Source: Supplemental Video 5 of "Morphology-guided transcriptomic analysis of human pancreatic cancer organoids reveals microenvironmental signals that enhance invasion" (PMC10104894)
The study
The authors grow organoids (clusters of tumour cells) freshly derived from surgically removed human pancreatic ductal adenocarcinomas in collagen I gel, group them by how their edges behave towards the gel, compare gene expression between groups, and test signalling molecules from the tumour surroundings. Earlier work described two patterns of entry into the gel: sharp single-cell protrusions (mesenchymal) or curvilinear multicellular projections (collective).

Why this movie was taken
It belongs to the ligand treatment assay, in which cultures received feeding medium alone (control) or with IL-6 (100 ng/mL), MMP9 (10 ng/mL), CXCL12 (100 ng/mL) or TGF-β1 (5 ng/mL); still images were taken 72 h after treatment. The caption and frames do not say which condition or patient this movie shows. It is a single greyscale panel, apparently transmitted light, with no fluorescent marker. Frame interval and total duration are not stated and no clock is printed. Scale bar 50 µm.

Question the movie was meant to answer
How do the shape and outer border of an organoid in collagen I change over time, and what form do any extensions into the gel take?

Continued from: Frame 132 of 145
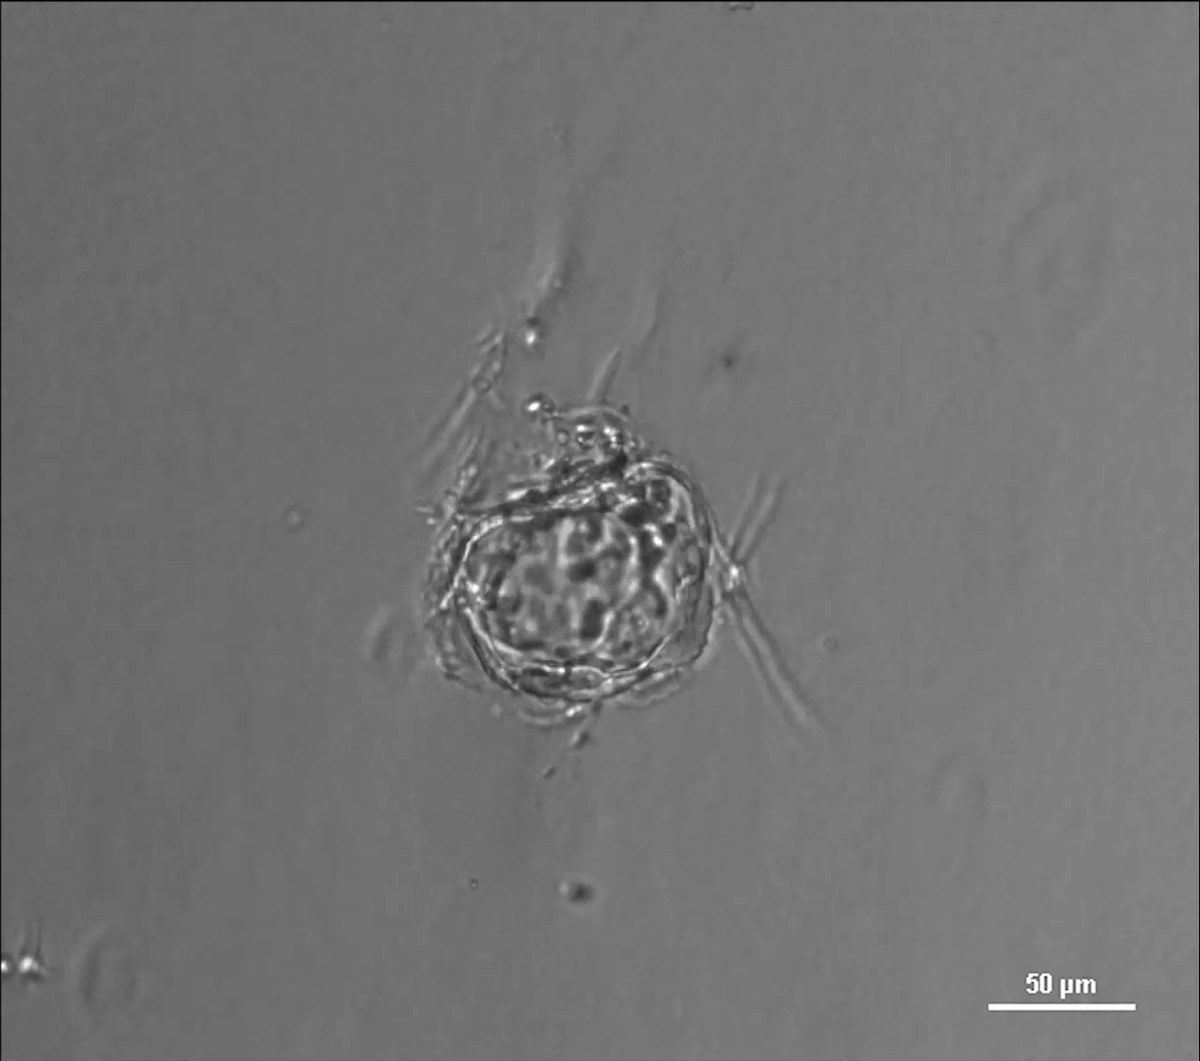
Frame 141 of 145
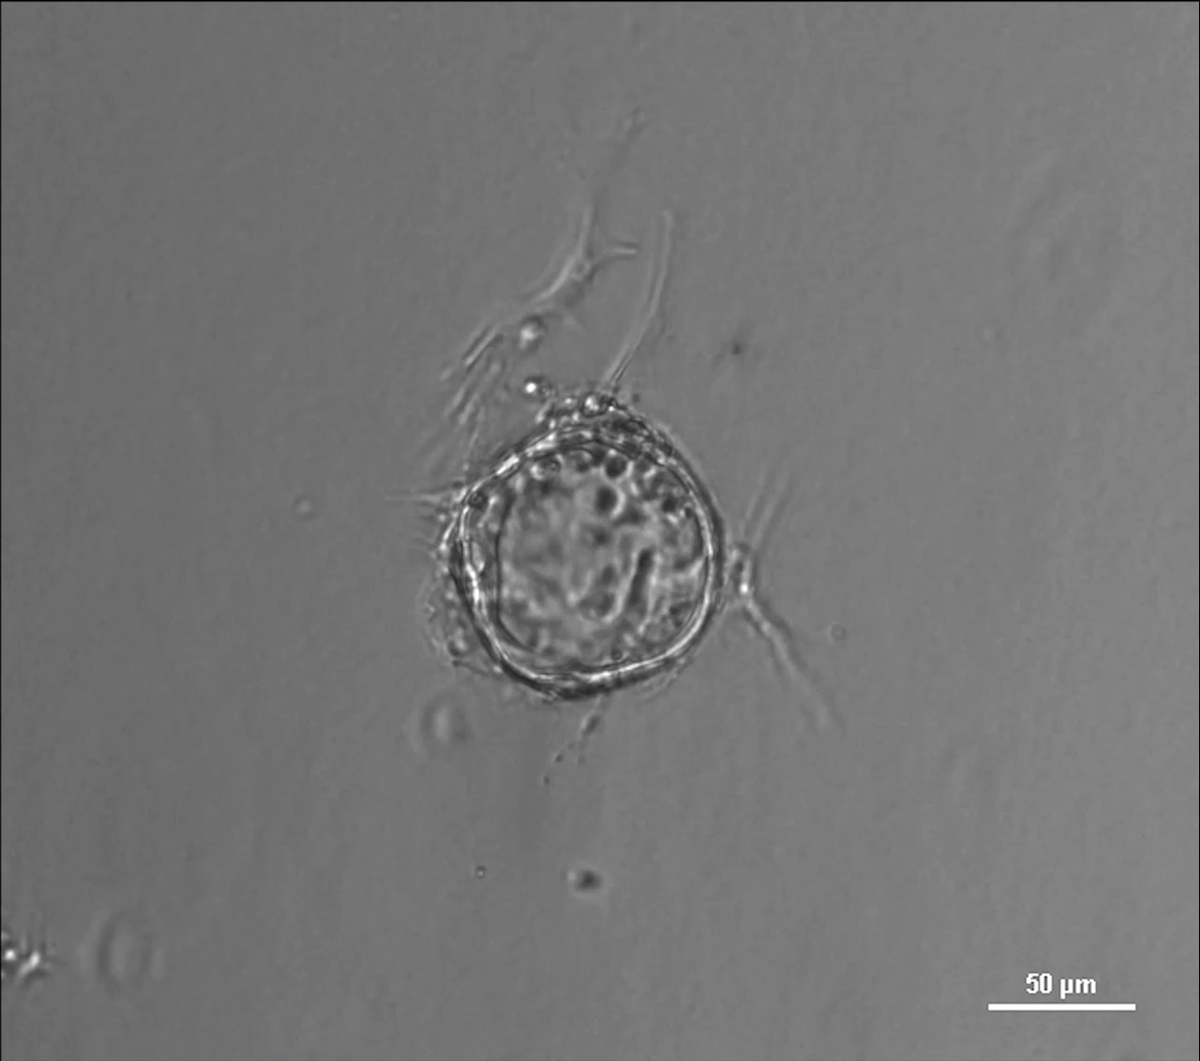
The epithelium keeps refilling behind a resealed wall, now mainly toward the cap. The flattened wall there bulges out steadily, then slows, adding roughly 15 µm of depth while width changes little; the granular knob is pressed into a rim. This uneven recovery fits rising lumen pressure with relaxation of the flat segment. On the flank opposite the side process, a dark inner contour persists as its gap to the outer wall narrows from about 20 to 15 µm, probably a wall fold or stacked cells.

The processes fill out as the cyst swells. The stalk's neighbour becomes one continuous curved process about 60 µm long; its tip appears advanced, but a faint path was there early, so focus may contribute. The stalk's outer fork returns with a side arm about 15 µm long, and its shaft now curves past the bright bead toward the lower strands. The bead, only about 6 µm wide, therefore looks like a body beside the stalk, a bleb or debris, rather than part of its shaft. The short flank spike lengthens to about 20 µm beside finer threads. The side node persists with fainter upper arms. No cohesive strand forms.

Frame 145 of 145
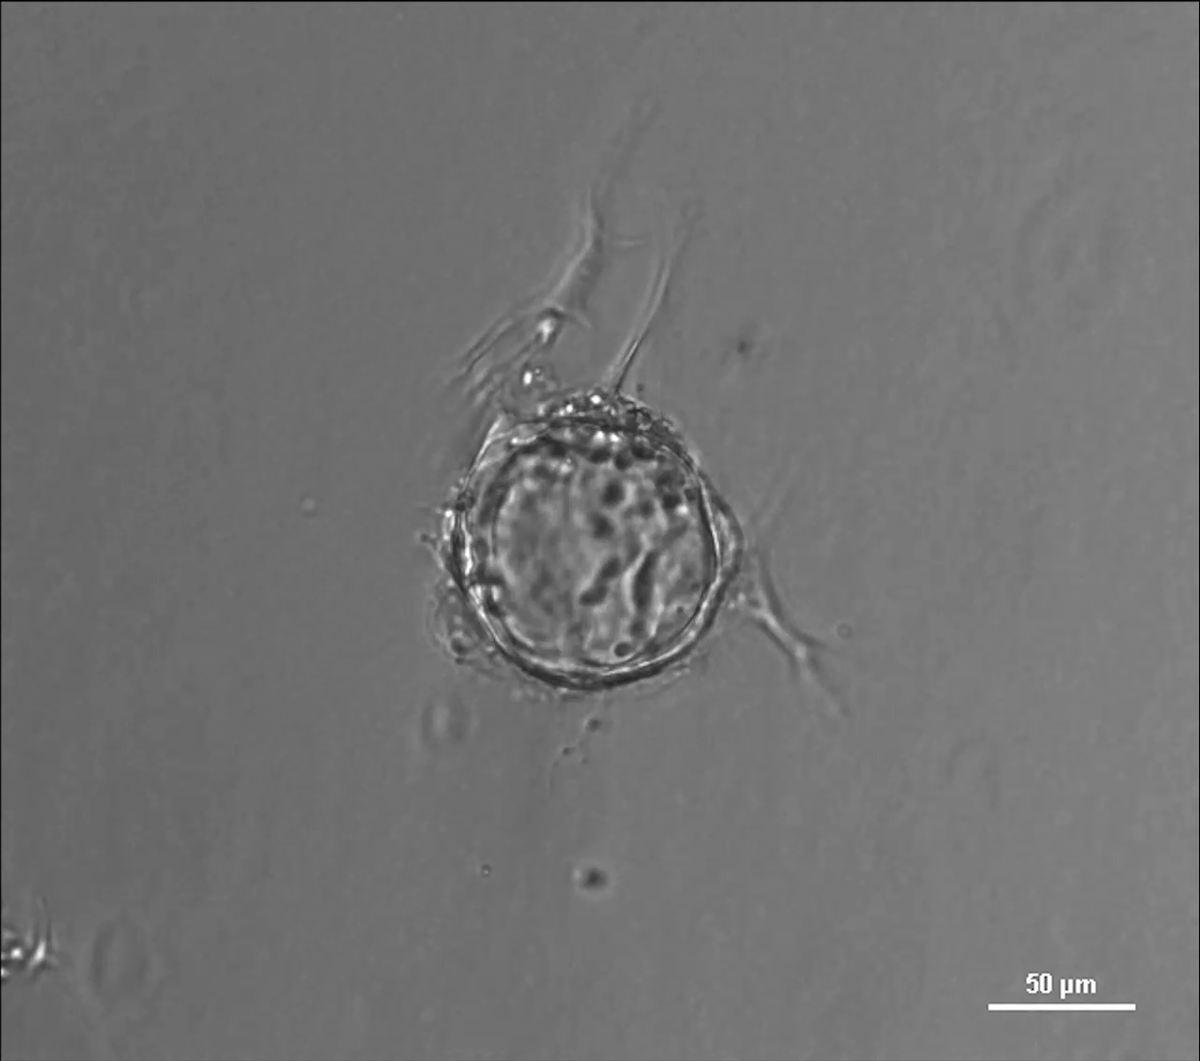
The epithelium stops gaining volume as the movie ends, and its layers rearrange instead. The border barely changes at first, then the inner ring becomes angular and draws slightly inward, and in the last step it rounds up and widens from about 95 to 100 µm while losing a little depth. A small leak followed by renewed secretion would fit, but so would uneven contraction and relaxation. A straight-edged film now spans the stalk-side shoulder, and the outer contour peaks toward the side process. This favours an outer layer tethered to the processes, though focus contributes.

The side process loses its compact node and gains a small fork about 25-30 µm from the wall, while its upper arms fade. The opposite flank spike largely disappears, so it was short-lived or left focus. The stalk and its neighbour hold, apart from the stalk's fading side arm.

Throughout, the organoid extends slender, branching processes from a repeatedly inflating and collapsing cyst. No cohesive strand or clearly escaping cell body appears, and the ligand condition remains unknown.

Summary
The organoid works like a small pressurised duct. A thin epithelium encloses a lumen, probably fills it by ion-driven secretion, and seems to leak and reseal. After two small fill-and-slacken cycles (frames 1–12), the cyst swells from about 60 µm to 110 µm (around frame 37), collapses by frame 49, refills to about 122 by 110 µm by frame 82, and drops from full size at frame 88. It peaks near 142 by 131 µm at frame 111, then falls stepwise, its inner ring buckling to about 72 by 58 µm at frame 124. It recovers to a ring of nearly 100 µm by frame 145. Filling is mostly slower than loss, and the wall bunches when slack and thins when stretched. No breach was seen, so contraction may contribute.

Meanwhile slender processes enter the collagen: a forked stalk by frame 37, a neighbour by frame 70 and a side process clear from frame 78. They branch, fade and return, and mostly hold their positions through collapses, probably by adhesion to collagen. No clock is shown and about a third of the frames repeat the one before, so rates are unknown and short pauses mean little.

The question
Partly answered. The border repeatedly expands, rounds, shrinks and buckles without breaking into invading strands; frames 1, 70, 104, 123 and 145 show the sequence. Extensions are narrow, pointed and often forked, closest to the single-cell (mesenchymal) pattern. The stalk and its neighbour are clear at frame 70, the stalk reaches far from the ring at frame 123, and three main processes stand at frame 145. No curvilinear multicellular projection or clearly escaping cell body appears. The study's Supplemental Video 6 looks different: an organoid without such cycles of inflation draws out broad, tapering extensions. One focal plane without markers cannot show how many cells form each process, or separate every process from collagen strands. The ligand and patient are unidentified, so no treatment effect can be inferred.

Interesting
1. The cyst cycles between filling and sudden loss, although its size before loss varies. Other pancreas organoids also inflate and suddenly collapse, small ones most often (PMC7903752), and greater epithelial permeability lowers lumen pressure (PMC12807866). Leaks may depend on junction strength rather than a fixed size. Moderate confidence in leakage, since contraction is an alternative. Test: lumen dye with a junction reporter, plus CFTR (chloride channel) or myosin inhibitors.

2. The processes persist when the lumen empties (frames 49 and 123), and the stalk's neighbour fades and returns along nearly the same path (frames 112–141). Adhesion probably holds them, and they may reuse tracks in the collagen. High confidence that they persist without full lumen pressure, low in track reuse because focus varies. Test: live actin and microtubule labels with collagen reflection imaging, integrin blocking or MMP inhibition; in some carcinoma lines such protrusions need microtubules more than actin (PMC3534040).

3. Shrinkage exposes a film and granular cap outside the lumen-facing ring, with processes meeting that film (frame 123). Invading processes might arise from an outer cell population, possibly including stromal cells. Low to moderate confidence, as the film could be compacted matrix. Test: z-stacks with membrane and viability dyes, staining for keratin, vimentin and laminin, and tumour-mutation genotyping.

